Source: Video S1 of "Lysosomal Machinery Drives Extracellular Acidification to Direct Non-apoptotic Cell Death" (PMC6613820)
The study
The authors study how germline nurse cells are eliminated at the end of Drosophila oogenesis. Each egg chamber has 15 nurse cells connected to one oocyte, within a layer of somatic follicle cells; late in oogenesis a subset, the stretch follicle cells, surrounds the nurse cells. The authors ask what these cells contribute to nurse cell death.

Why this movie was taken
It is part of the basic description of normal development, with no gene knocked down. A stage 13 egg chamber was dissected and filmed live in Schneider's medium on a laser scanning confocal microscope. Green: myristoylated (membrane-tethered) GFP driven in stretch follicle cells by PG150-GAL4. Magenta: LysoTracker Red, a dye that accumulates in acidic compartments; overlap with green looks white. Hoechst was also in the medium, but no separate colour for it is evident. Single panel. The printed clock runs from 00:00 to 01:09 over 24 frames; it is marked "min" but is probably hours:minutes (about 3 min per frame), since the paper describes about an hour of imaging. No scale bar is visible.

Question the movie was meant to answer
Where is acidic signal found in and around the nurse cells, and how, if at all, does it change over time?

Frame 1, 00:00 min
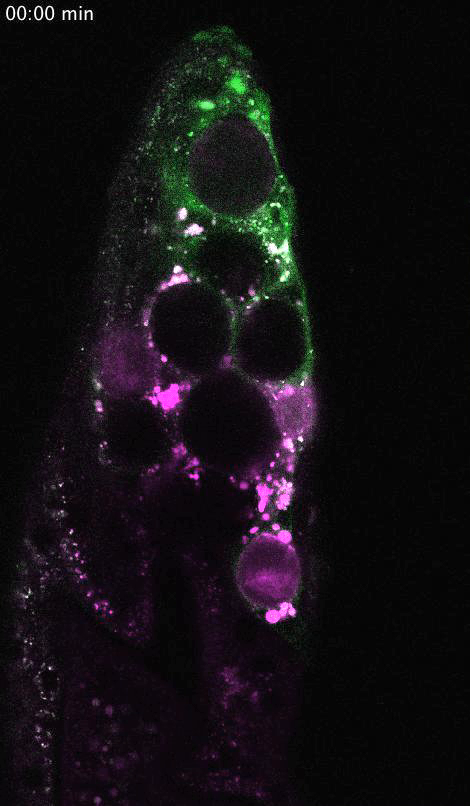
This is the end of the nurse cells' working life. Fifteen polyploid germline nurse cells supply the oocyte through ring canals and, at about stage 11, dump their cytoplasm into it. What remains by stage 13 is mostly large nuclei with little cytoplasm, wrapped by somatic stretch follicle cells. Lysosomes acidify when V-ATPases pump in protons, and LysoTracker accumulates wherever pH is low. In fixed egg chambers, LysoTracker-positive organelles lie around the nuclei from stage 12 and the dye fills the nuclei in stage 13 (PMC3786910). The movie can therefore ask how acidity passes from vesicles around the remnants to the remnants themselves, and myr-GFP shows where the stretch follicle cell membranes lie.

The remnants are already out of step with one another. Several round profiles, probably nurse cell nuclei, exclude LysoTracker, so they are not detectably acidic; the anterior-most holds just a trace. Two at the flanks carry moderate diffuse signal, and the one nearest the oocyte is the most filled, with intensely acidic vesicles clustered at its ends. Acidic vesicles also crowd the gaps between unacidified nuclei. Myr-GFP lines some of these gaps, most clearly anteriorly, and some vesicles overlap it, which fits acidic compartments in stretch follicle cells; two GFP-rich bodies near the anterior tip still carry little LysoTracker. Where GFP is faint, ownership is uncertain. The oocyte's weaker puncta may be yolk or other acidic organelles. One frame cannot show whether the vesicles precede nuclear acidification.

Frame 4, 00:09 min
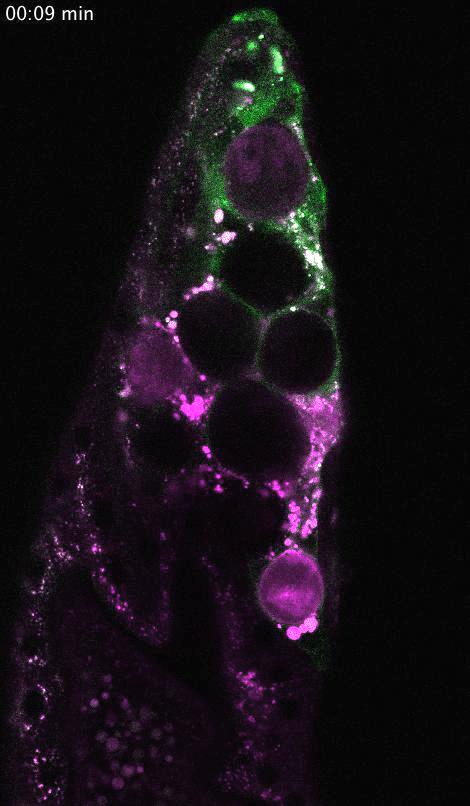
The anterior-most nurse cell remnant is now acidifying. The LysoTracker signal in its nucleus-sized interior about doubles, step by step, over 9 minutes (if the clock is hours:minutes), while its dark neighbours stay dark. The second nucleus's profile widens, so the focal plane has shifted somewhat, but the anterior profile changes width by only about 5% as it brightens, which argues against focus as the main cause. The remnant nearest the oocyte, already acidic, gains about 40% more, while the flank remnant on the inner side of the chamber holds steady, so acidification has its own timing in each.

The dye fills the anterior interior diffusely, with a brighter patch beside small dark spots that may be chromatin or nucleolar material, rather than arriving as discrete vesicles. Small ions pass nuclear pores, so acid entering the remnant from outside could spread like this. Stretch follicle cell membrane, rich in myr-GFP, surrounds this nucleus, with acidic vesicles nearby. The two GFP-rich bodies in the anterior stretch follicle cells also gain LysoTracker, so these cells are probably acidifying compartments of their own. They could supply the acid, but leakage from the nurse cell's own lysosomes would look similar. Vesicles also lie against nuclei that remain dark, so contact alone does not trigger immediate filling.

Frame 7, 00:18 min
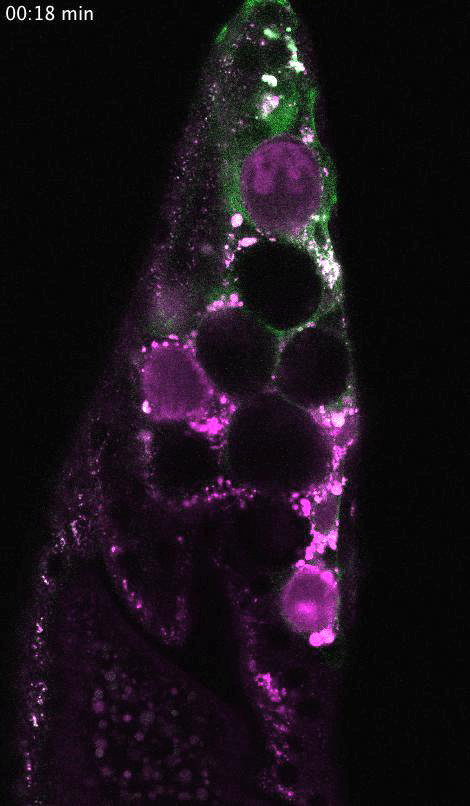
Acidification is deepening in two remnants that had already begun it, and it is not spreading to their neighbours. The anterior nucleus gains a further three quarters in LysoTracker by 00:18, and the remnant nearest the oocyte rises by about 10%, while the flank remnant on the inner side stays level and the large nuclei between and behind stay dark. Each remnant seems to cross some threshold on its own, perhaps when its envelope or the surrounding nurse cell membrane becomes leaky, rather than acid diffusing freely from one to the next.

Inside the anterior nucleus, paired lobes now stand out brighter than the surrounding nucleoplasm. Some internal material, possibly condensing chromatin, retains more dye, so brightness there may not report pH alone.

In the anterior stretch follicle cells, the two GFP-rich bodies now carry strong LysoTracker as well as GFP; the elongated one holds roughly three times its starting level. They look like stretch follicle cell compartments turning acidic, perhaps lysosomes that have taken in membrane, although a focal shift between 00:15 and 00:18 sharpens part of the change.

Acidic vesicles edge the flank remnant and form a row between the posterior dark nuclei, but with the tissue shifting they could be newly in view rather than recruited. The slightly smaller profile of the remnant nearest the oocyte is not secure evidence of shrinkage.

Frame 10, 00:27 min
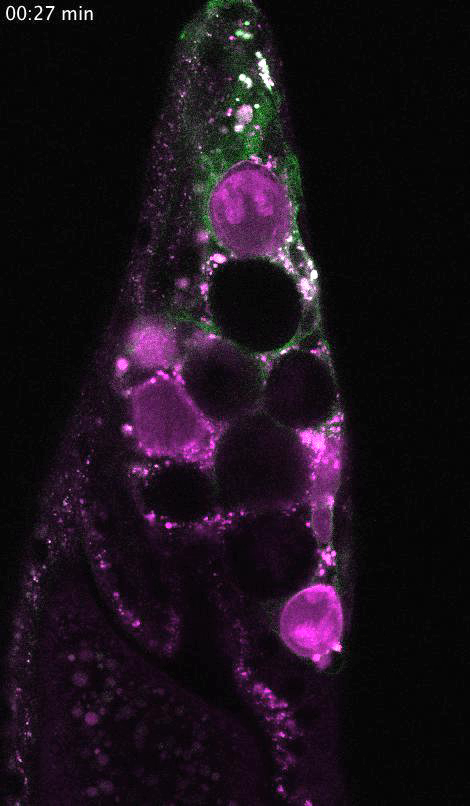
The anterior nurse cell nucleus is still acidifying, and its inner lobes brighten with the nucleoplasm, so more dye is entering or being retained throughout it. The nucleus just behind it remains the darkest, although stretch follicle cell membrane and acidic vesicles press against it. Being wrapped is therefore not enough; probably a later step, such as loss of a membrane barrier or enough proton delivery, decides when a remnant fills.

The flank remnant on the inner side, level until 00:18, begins a slow rise and is about a fifth brighter by 00:27. A second acidic body builds up beside it, from a faint haze at 00:18 to a strong diffuse signal at 00:27. It could be another remnant acidifying, but its blurred edge means it may partly be rising into focus. Diffuse signal also fills the lateral gap between vesicles, where the other flank remnant lay at 00:00, so it is possibly a thin slice of that remnant.

The remnant nearest the oocyte keeps gaining dye, by nearly 20% in these 9 minutes. It looks wider again, so its earlier narrowing was probably a focal effect, not shrinkage.

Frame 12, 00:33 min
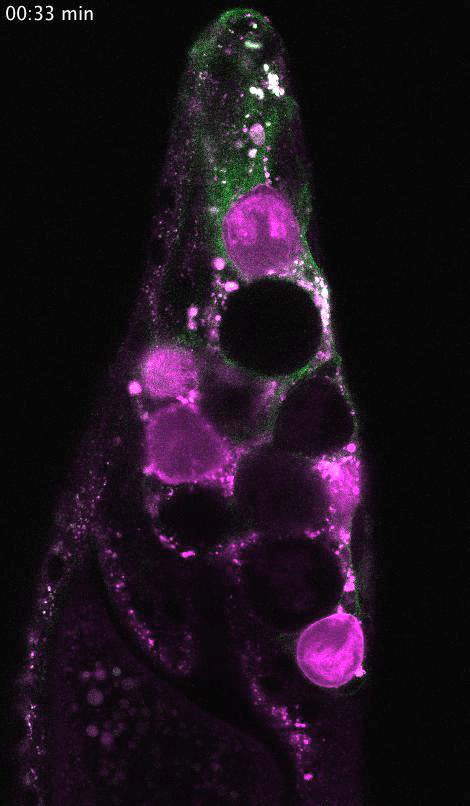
Acidification continues in remnants that had already started, and no nucleus that was dark at 00:27 has clearly begun. The anterior nucleus keeps its pace, gaining about 30% more LysoTracker in 6 minutes, lobes and nucleoplasm together, and the inner flank remnant continues its slower climb. The nucleus directly behind the anterior one stays black despite acidic vesicles and myr-GFP-rich stretch follicle cell membrane along its sides. Six more minutes of contact have not filled it, which again points to a separate, remnant-specific step.

The acidic body beside the flank remnant gains a clearer, rounded outline, so it is probably another nurse cell nucleus. How much of its rise is acidification is unsettled, because the dark nucleus next to it blurs as the plane shifts.

The remnant nearest the oocyte reaches about twice its starting signal. Parts of it are now at the display ceiling, so later gains there may be hidden.

In the lateral gap, diffuse signal strengthens among crowded vesicles. A small, moderately acidic oval there, faintly edged by myr-GFP, narrows and disappears by 00:33. It may be a large acidic compartment in a stretch follicle cell, but it probably left focus; emptying into a nurse cell is not shown.

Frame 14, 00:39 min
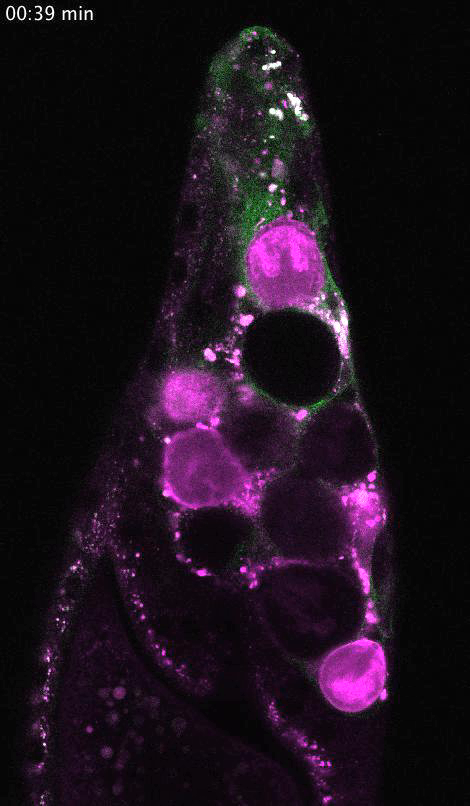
The remnants keep their separate states: the anterior nurse cell nucleus goes on accumulating LysoTracker, and no fully dark nucleus crosses over. Its nucleoplasm rises by about a quarter in 6 minutes, at least as fast in proportion as its lobes, which near the display ceiling. The fill is therefore still reaching the whole nucleus, while the lobes' extra signal probably means that dye is held on condensed chromatin or nucleolar material as well as trapped by low pH.

The nucleus behind it stays black within a thin myr-GFP-lined sheath, so the stretch follicle cell wrapping persists without acid detectably entering. Acidic vesicles regroup along its flank and one appears at its posterior edge. They may be moving within the stretch follicle cells, but the chamber drifts and the plane shifts, so new delivery is not shown.

The inner flank remnant keeps acidifying, up roughly another seventh since 00:33, and faint curved strands now show inside it, perhaps folds of the nuclear lamina or chromatin. The acidic body beside it blurs and broadens without clearly gaining signal. The diffuse patch in the lateral gap shrinks as vesicles remain, more likely a focal change than loss of acidity.

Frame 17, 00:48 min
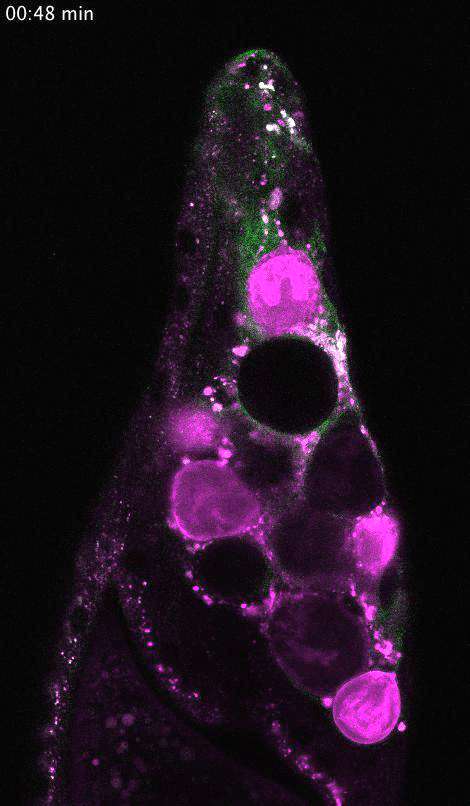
The lateral gap now shows an acidified nurse cell remnant clearly. Between 00:39 and 00:48 its diffuse haze becomes a compact oval, filled with LysoTracker and brightest around its anterior and outer edge. It lies where the second, moderately acidic flank remnant lay at 00:00, so it is probably the same remnant returning to focus, more acidic than before, rather than a new one. Some of the rise between these frames is its entry into focus. The blurred body beside the other flank remnant shrinks, more likely leaving focus than losing acid, while that flank remnant itself continues to brighten.

The anterior nucleus still gains dye, and most of its lobe signal is now at the display ceiling. Directly behind it, the black nucleus remains unfilled, even though acidic vesicles build up from one spot into a band along its posterior border, mixed with myr-GFP. The dark nucleus beneath this band is narrowing as the plane leaves it, so the band may be stretch follicle cell cytoplasm coming into view rather than newly gathered. The vesicles probably belong to that cytoplasm, so local acid lies against this nucleus without entering it.

The large posterior nucleus shows clearer faint internal strands, and its mean signal is up by nearly half, possibly slight dye entry or simply a different slice through its chromatin.

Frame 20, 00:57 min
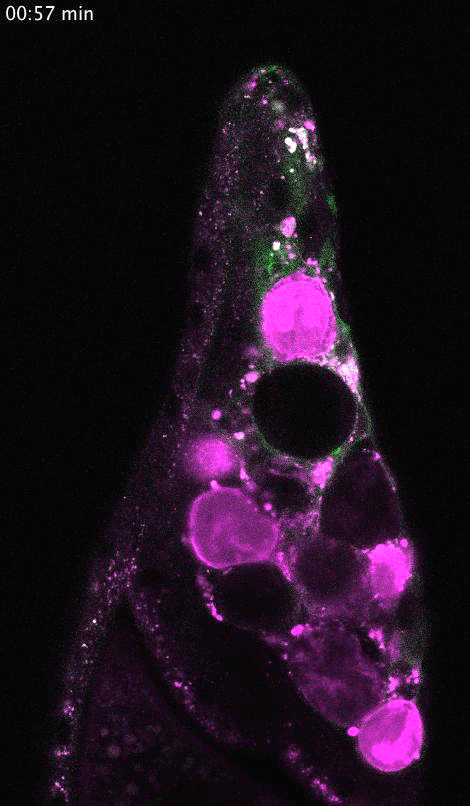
The large posterior nurse cell nucleus has probably started to acidify, the best candidate among the nuclei that were dark. Its LysoTracker signal rises at every frame between 00:48 and 00:57, by about two thirds in all, as its faint strands give way to a broader haze, still well below the level in the filled remnants. Its border also becomes less distinct, so a new slice through the nucleus could explain part of the rise. The central dark nucleus carries a fainter haze, but its profile is shrinking as the plane leaves it, so glow from acidic neighbours may account for that.

The anterior nucleus is close to the display ceiling. Its nucleoplasm catches up with the lobes, consistent with continued acid or dye entry, though a narrow cleft between the lobes still shows and the ceiling hides how much brighter they are. The black nucleus behind it still excludes dye, while acidic vesicles at its posterior border form a denser cluster beside myr-GFP-lined membrane, so local acid still does not fill it.

The lateral remnant keeps a thick, bright anterior and outer edge. Some of that edge is probably clustered vesicles outside it, perhaps in stretch follicle cells. The inner flank remnant is still slowly gaining dye.

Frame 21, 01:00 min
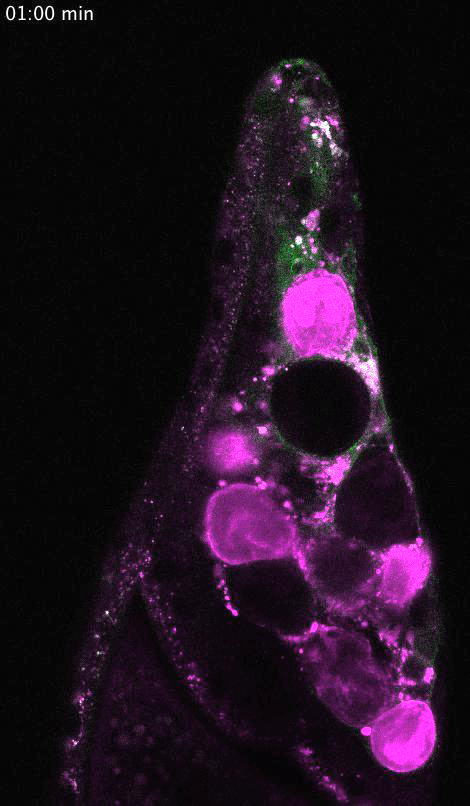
The acidification pattern holds for another 3 minutes, and no excluded nurse cell nucleus clearly fills. The large posterior nucleus gains about another 10% in LysoTracker as its border and internal strands become more distinct. Persistence in this clearer view makes dye entry more plausible than a change of focus alone, though one interval cannot exclude a different slice through its chromatin.

Behind the black nucleus, the acidic cluster now continues as a branched band along the neighbouring dark nucleus. It occupies the place where a smaller dark nucleus was seen until now; that nucleus's profile has been shrinking and is almost gone. The plane is therefore probably leaving that nucleus and exposing the stretch follicle cell cytoplasm over it, so the vesicles need not have moved or merged. The black nucleus and its remaining neighbour stay largely free of dye, so their barriers still separate them from the acidic compartments alongside.

The anterior nucleus is unchanged at the display ceiling: its bright lobes remain separated by a darker cleft, with a dimmer posterior region, so internal material still shapes dye retention.

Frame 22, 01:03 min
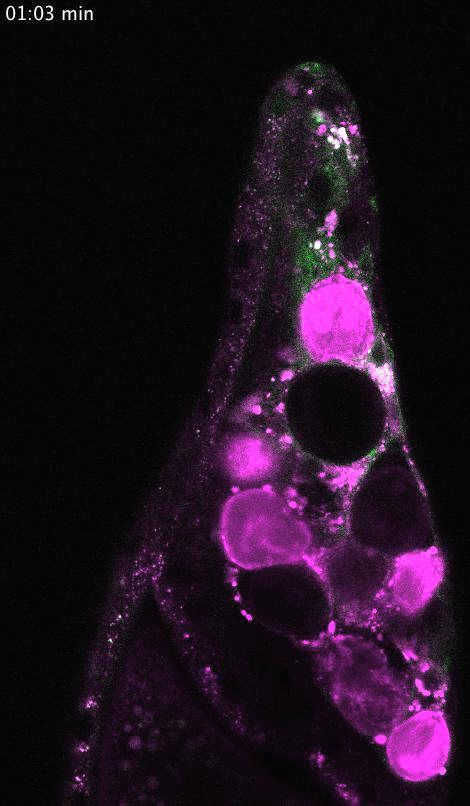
No nurse cell remnant changes state in these 3 minutes. The anterior nucleus stays strongly filled, its darker cleft and dimmer posterior part still visible, and the nucleus behind it still excludes LysoTracker. The large posterior nucleus rises by a little under 10%, the same slow gain as in the interval before, so acid is probably entering it slowly. The inner flank remnant also edges upward.

The acidic material between the remnants is what looks rearranged. At the posterior border of the black nucleus it remains a dense wedge mixed with myr-GFP, probably vesicles packed into stretch follicle cell cytoplasm where several remnants meet. The branch running farther back now breaks into separate puncta in the space where the small dark nucleus has gone from view, so its continuity at 01:00 was probably a chance alignment of vesicles in that slice. Vesicles along the black nucleus's other flank look slightly larger and clearer, but the chamber has drifted, so neither movement nor new acidification is established.

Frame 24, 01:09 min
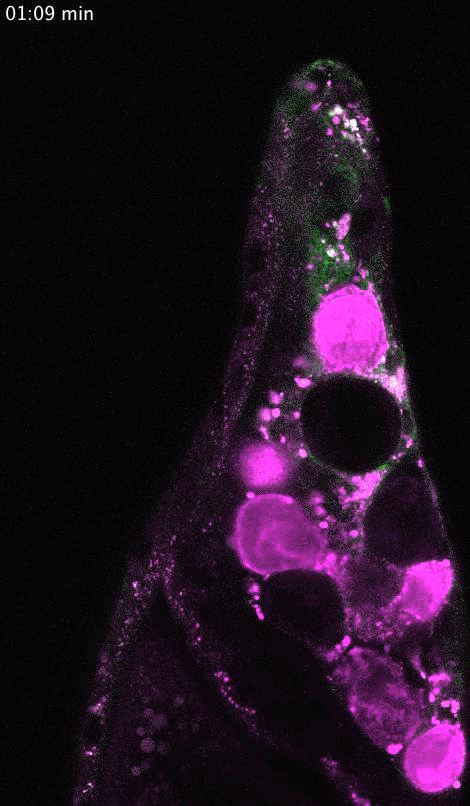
The nurse cell remnants end the recording still at separate stages of acidification. The anterior nucleus is at its display ceiling and its cleft is harder to see, consistent with a little more dye entering. The large posterior nucleus goes on filling, up by about a fifth in these 6 minutes and mottled inside, so partial acidification is now the likeliest reading, though it remains well below the filled remnants. The nucleus behind the anterior one still excludes LysoTracker after the whole movie, despite vesicles and myr-GFP-lined membrane around it. The central dark nucleus is hazier, but only a small slice of it remains in view.

Acidic vesicles form a fuller cluster on the black nucleus's inner flank by 01:06 and remain there at 01:09. They may be gathering in stretch follicle cell cytoplasm, but faint GFP and a shifting plane leave ownership and movement open. The blurred acidic body beside them brightens, possibly by coming into focus.

Overall, acidic vesicles lie beside filling and non-filling nuclei alike, so their presence does not predict when a nucleus fills. That fits outside acid delivery gated by a remnant-specific step, without excluding the nurse cell's own lysosomes.

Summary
Late nurse cell remnants, mostly large nuclei, sit within stretch follicle cells and acidify asynchronously. At 00:00, LysoTracker vesicles already crowd the gaps between remnants. The remnant nearest the oocyte is the most filled, two flank remnants are moderately acidic, and most other nuclei exclude the dye. The anterior nucleus starts with a trace of signal, rises about fivefold by 00:27 and is near the display ceiling from about 00:54. The remnant nearest the oocyte doubles by 00:33 and then also nears the ceiling. The inner flank remnant stays level until about 00:18, then climbs steadily to more than twice its starting signal by 01:09. The large posterior nucleus rises about fivefold from 00:21 to 01:09, so it has very probably begun to acidify. The nucleus behind the anterior one excludes dye throughout, despite adjoining vesicles and myr-GFP-lined membrane. In the anterior stretch follicle cells, GFP-rich bodies become strongly LysoTracker-positive by 00:18–00:27. In other work, ablating stretch follicle cells abolishes nurse cell acidification, and V-ATPase sits on their plasma membrane facing the nurse cells (reviewed in PMC8228772). This movie fits such delivery but does not show it; the nurse cell's own lysosomes could also contribute.

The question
The movie answers this partly. Acidic signal lies in vesicles between and around the remnants, some overlapping myr-GFP, and diffusely inside a subset of nurse cell nuclei (00:00). The clearest change is the anterior nucleus, which goes from a trace to filled while its neighbour stays black (00:00, 00:27, 00:39, 01:09). The flank remnant deepens later (00:18, 00:39, 01:09), and the posterior nucleus begins to follow (00:39, 00:57, 01:09). Acidic vesicles therefore surround these nuclei before they fill strongly, but filling does not sweep from one nucleus to the next. The steady black nucleus argues against a general rise in dye loading or background. Myr-GFP fades during the movie, leaving many vesicles unassigned. Drift and focal shifts obscure vesicle movement: one small dark nucleus slips out of the plane by about 01:03, exposing vesicle-filled cytoplasm in its place. One chamber without perturbation cannot show where the acid comes from.

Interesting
1. The black nucleus resists filling for the whole movie beside acidic vesicles. In other work nurse cell nuclear envelopes are already permeable by about stages 10–11 (PMC8228772), so an intact nurse cell plasma membrane or late proton delivery is a likelier reason than an intact envelope. The exclusion is clear; the cause is a guess. Test: image envelope and plasma membrane markers, and tagged V-ATPase in stretch follicle cells, alongside LysoTracker to see which change precedes filling.

2. The anterior nucleus looks only about 10% narrower after 00:33 than at 00:00, while the black nucleus's profile widens over the first 30 minutes before holding steady, so the plane is moving through these bodies. Nurse cell nuclei are known to condense until they disappear (PMC3786910), but confidence that this movie shows shrinkage is low, and the remnant nearest the oocyte does not shrink. Test: measure volumes in z-stacks.

3. Bright lobes appear inside the anterior nucleus (00:09–00:39), and curved strands inside the flank and posterior remnants. Dye may be held by condensing chromatin or nucleolar material as well as by low pH; the strands and clefts could also be folds of the nuclear lamina, which deepen and then break up in stages 12–13 (PMC8228772). The lobes are clear; their identity is not. Test: tag histone, lamin and fibrillarin, and use a ratiometric pH sensor.

